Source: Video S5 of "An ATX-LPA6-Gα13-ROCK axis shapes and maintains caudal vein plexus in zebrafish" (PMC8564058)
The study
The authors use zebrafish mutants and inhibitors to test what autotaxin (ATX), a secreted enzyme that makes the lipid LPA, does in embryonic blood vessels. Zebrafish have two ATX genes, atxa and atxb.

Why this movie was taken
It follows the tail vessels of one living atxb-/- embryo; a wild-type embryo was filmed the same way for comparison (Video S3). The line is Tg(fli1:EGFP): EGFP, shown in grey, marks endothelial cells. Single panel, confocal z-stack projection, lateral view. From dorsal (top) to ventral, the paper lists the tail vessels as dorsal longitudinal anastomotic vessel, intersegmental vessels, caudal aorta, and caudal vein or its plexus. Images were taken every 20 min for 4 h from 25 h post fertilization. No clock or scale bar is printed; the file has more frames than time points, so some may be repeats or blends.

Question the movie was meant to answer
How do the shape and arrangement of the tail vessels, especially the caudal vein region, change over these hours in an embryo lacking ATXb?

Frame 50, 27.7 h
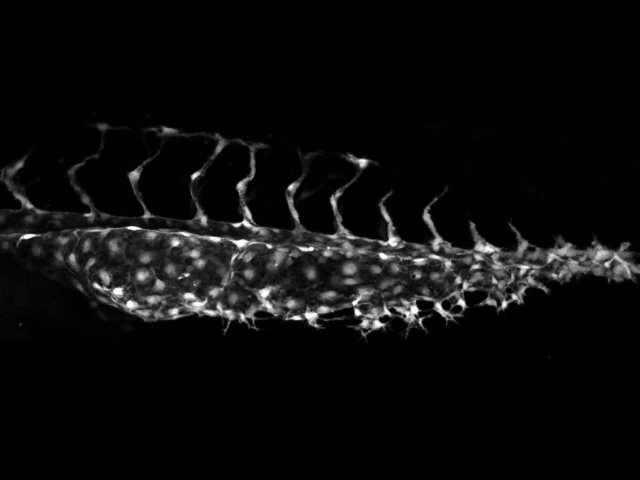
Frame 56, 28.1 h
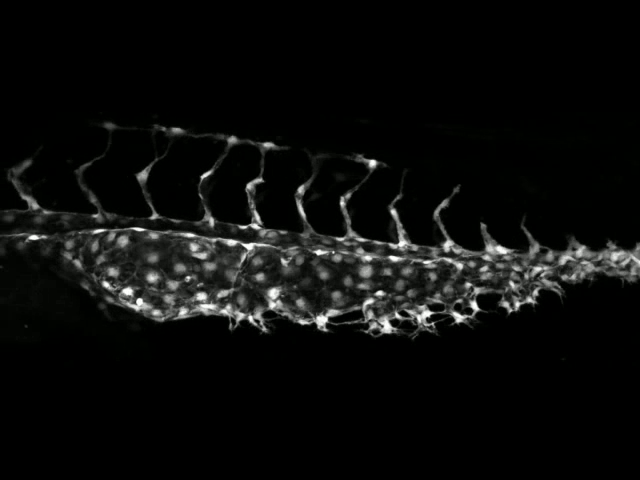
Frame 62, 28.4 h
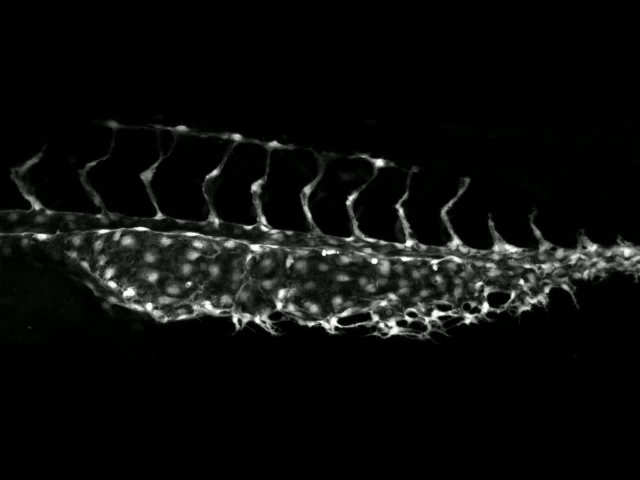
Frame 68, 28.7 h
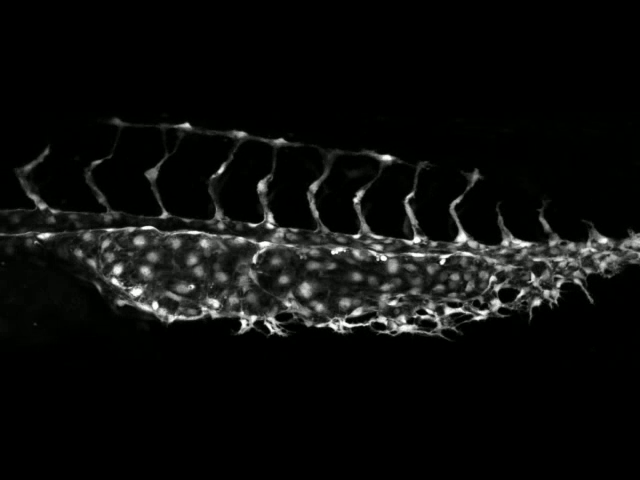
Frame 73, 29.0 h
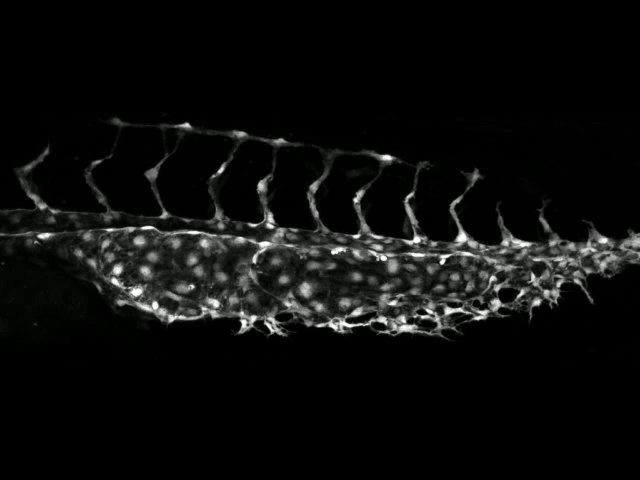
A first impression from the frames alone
Very bright round bodies and a beaded row appear along the vein roof late in the movie. Seen: tiny bright dots appear on the venous roof at about 28.1 h. At 28.4 h there are compact bright bodies at several roof sites, one hanging from a curved strand. At 28.7 h one site is a row of beads and another is a large body with smaller ones beside it. They are sharper and brighter than the hazy side-wall nuclei, and the notes do not mention them. Inference: they could be endothelial cells rounding up, dying and fragmenting; recoiled and beaded remnants of broken internal partitions; myeloid cells; or early haematopoietic cells leaving endothelium, although the main wave of that process is usually later. The bead row favours fragmentation or recoil. If so, wall loss in this mutant may involve cell loss or rupture as well as lumen expansion.

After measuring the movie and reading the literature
Bright round bodies in vein, also in wild type
Small, very bright round bodies really do lie along the roof of the tail vein in this one ATXb-lacking fish embryo, but one clump is present about two hours earlier than first reported and the one wild-type embryo filmed the same way has similar bodies, so they are not evidence of vessel damage caused by the mutation.

Stated first: no test here identifies the bodies. There is no death, blood or myeloid marker, and one embryo per genotype, so a genotype effect cannot be tested properly.

What is seen is real. Along the caudal vein roof of this atxb-/- embryo, three sites carry compact, very bright bodies in the last two independent images: a 6 px body that gains satellites, a body under a curved strand, and a bead row. They are brighter than four measured nuclei (main bodies 249-255, nuclei 151-187), but only some are smaller, and cores are clipped.

Two results change the story. First, timing. The movie has 13 real images. The bead-row site already holds a bright clump at about 26.1-26.4 h. Measured against an intersegmental vessel, it shifts about 20 px in 40 min, then stays within about 4 px for two hours. One of three sites thus long predates the reported onset; the other two appear at 28.4 h.

Second, the control. The one wild-type embryo shows similar bodies, singly and in pairs or small clusters, in the images checked from frame 34, about 26.8 h. Fifteen hand-picked measurements there, some of the same body at different times, have peaks of 242-255 and diameters of 3.6-8.1 px. At frames 58, 64 and 70, nine of twelve lie in the upper 32 px of the vein (1, 3, 5), against 1, 3, 3 mutant sites. Automated counts sum to 35 mutant and 55 wild type over four images, but the mutant is higher at frame 52 (11 against 7), another setting gives equal counts at two of three images, and the detectors miss the bead row and include nuclei. I claim only that no mutant excess is shown.

Other movies add little. The inhibitor embryo has a lasting round-body cluster inside the vein, there from its first frame; the DMSO embryo shows none in five frames viewed. That contrast points towards an ATX effect, but the cluster's presence at the start argues against a response to long treatment.

Dying-cell debris is my best guess (about 50%), on unequal pieces and one flat-to-round change; long residence is a point against it. Reporter-carrying blood or phagocytic cells are the main rival (28%), mitosis next (10%), then partition recoil and artefact (6% each). Identity and cause are untested.

Figure 2, which shows this experiment, does not mark the bodies, and the text read does not mention them. No exact precedent was found. The idea that the mutant loses walls through cell loss or rupture is not supported.

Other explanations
1) Rounded blood or myeloid progenitors, or phagocytes, carrying the reporter: about 28%. For: right tissue and stage (general knowledge), size, early shift along the roof, presence in wild type. Against: unequal small pieces; the clump stays put about 2 h.
2) Dividing endothelial cells: about 10%. For: a flat nucleus replaced by a round body in 20 min; an 8 px round body in wild type frame 58. Against: several unequal pieces; the first clump outlasts a mitosis.
3) Recoiled or beaded remnants of broken partitions: about 6%. For: one body hangs under a curved strand that was already bright 20 min earlier. Against: a clump is present from about 26.1 h, and wild type has similar bodies while it is gaining partitions.
4) Autofluorescent debris or display artefact: about 6%. Against: bodies move with the tissue over many independent images. Autofluorescence cannot be tested with one channel.

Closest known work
Nearest paper opened and read: the source paper PMC8564058 (in part). Same embryo, line and vessel; it reports failed subdivision and, in the parts read, not these bodies.
PMC8318303 (caudal vein pruning by endothelial rearrangement): abstract read; opened only through a failed keyword search, so no passage was read. Same vessel region, different process.
Abstract or its opening only, not opened: PMC6026200 (sprouting and intussusception in the fli1a:EGFP caudal vein plexus; pillars, not round bodies), PMC1884147 (survivin knockdown in fli1:EGFP embryos; anti-apoptotic gene, not live fragments), PMC3045372 (fli+ etsrp+ blood-vessel progenitors, earlier stage).
Left as new: only the description of bright bodies in these two embryos. That dying or rounded reporter-positive cells occur here is general knowledge; I did not verify it in a paper.

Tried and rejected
Counts, including those against my reading.
A check, Hessian blob score: missed the visible frame 70 bodies; dropped.
A check, strict peak detector, whole image, frames 40, 46, 52, 58, 64, 70: mutant 6, 6, 13, 11, 11, 14 (61); wild type 11, 10, 14, 17, 18, 18 (88). Per 1000 px of vessel area about 0.19 against 0.24, and at frame 52 slightly higher in the mutant (0.24 against 0.23). Many hits are vessel tips.
A check, strict setting, roof band: mutant 7, 8, 9 and wild type 7, 18, 9 at frames 52, 58, 64, so equal at two of three; the wild-type frame 70 value was cut off.
A check, roof band, contrast >=110, frames 52, 58, 64, 70: mutant 11, 7, 11, 6; wild type 7, 20, 16, 12. At >=130: mutant 7, 5, 9, 3; wild type 5, 15, 10, 9. Mutant is higher at frame 52 in both. This detector missed the bead row (both frames) and the (441,262) body, and counts some nuclei.
No detector cleanly isolates the bodies, so none gives a reliable rate. Wild-type tissue is more crowded, which can add false hits. The wild-type measurements were chosen by eye, not blind; 3 of the 12 at frames 58-70 lie below the roof band; persistence was not tracked in wild type. The DMSO embryo showed no cluster while the inhibitor embryo did, a difference in the direction of an ATX effect, though the inhibitor cluster was already there in frame 1.

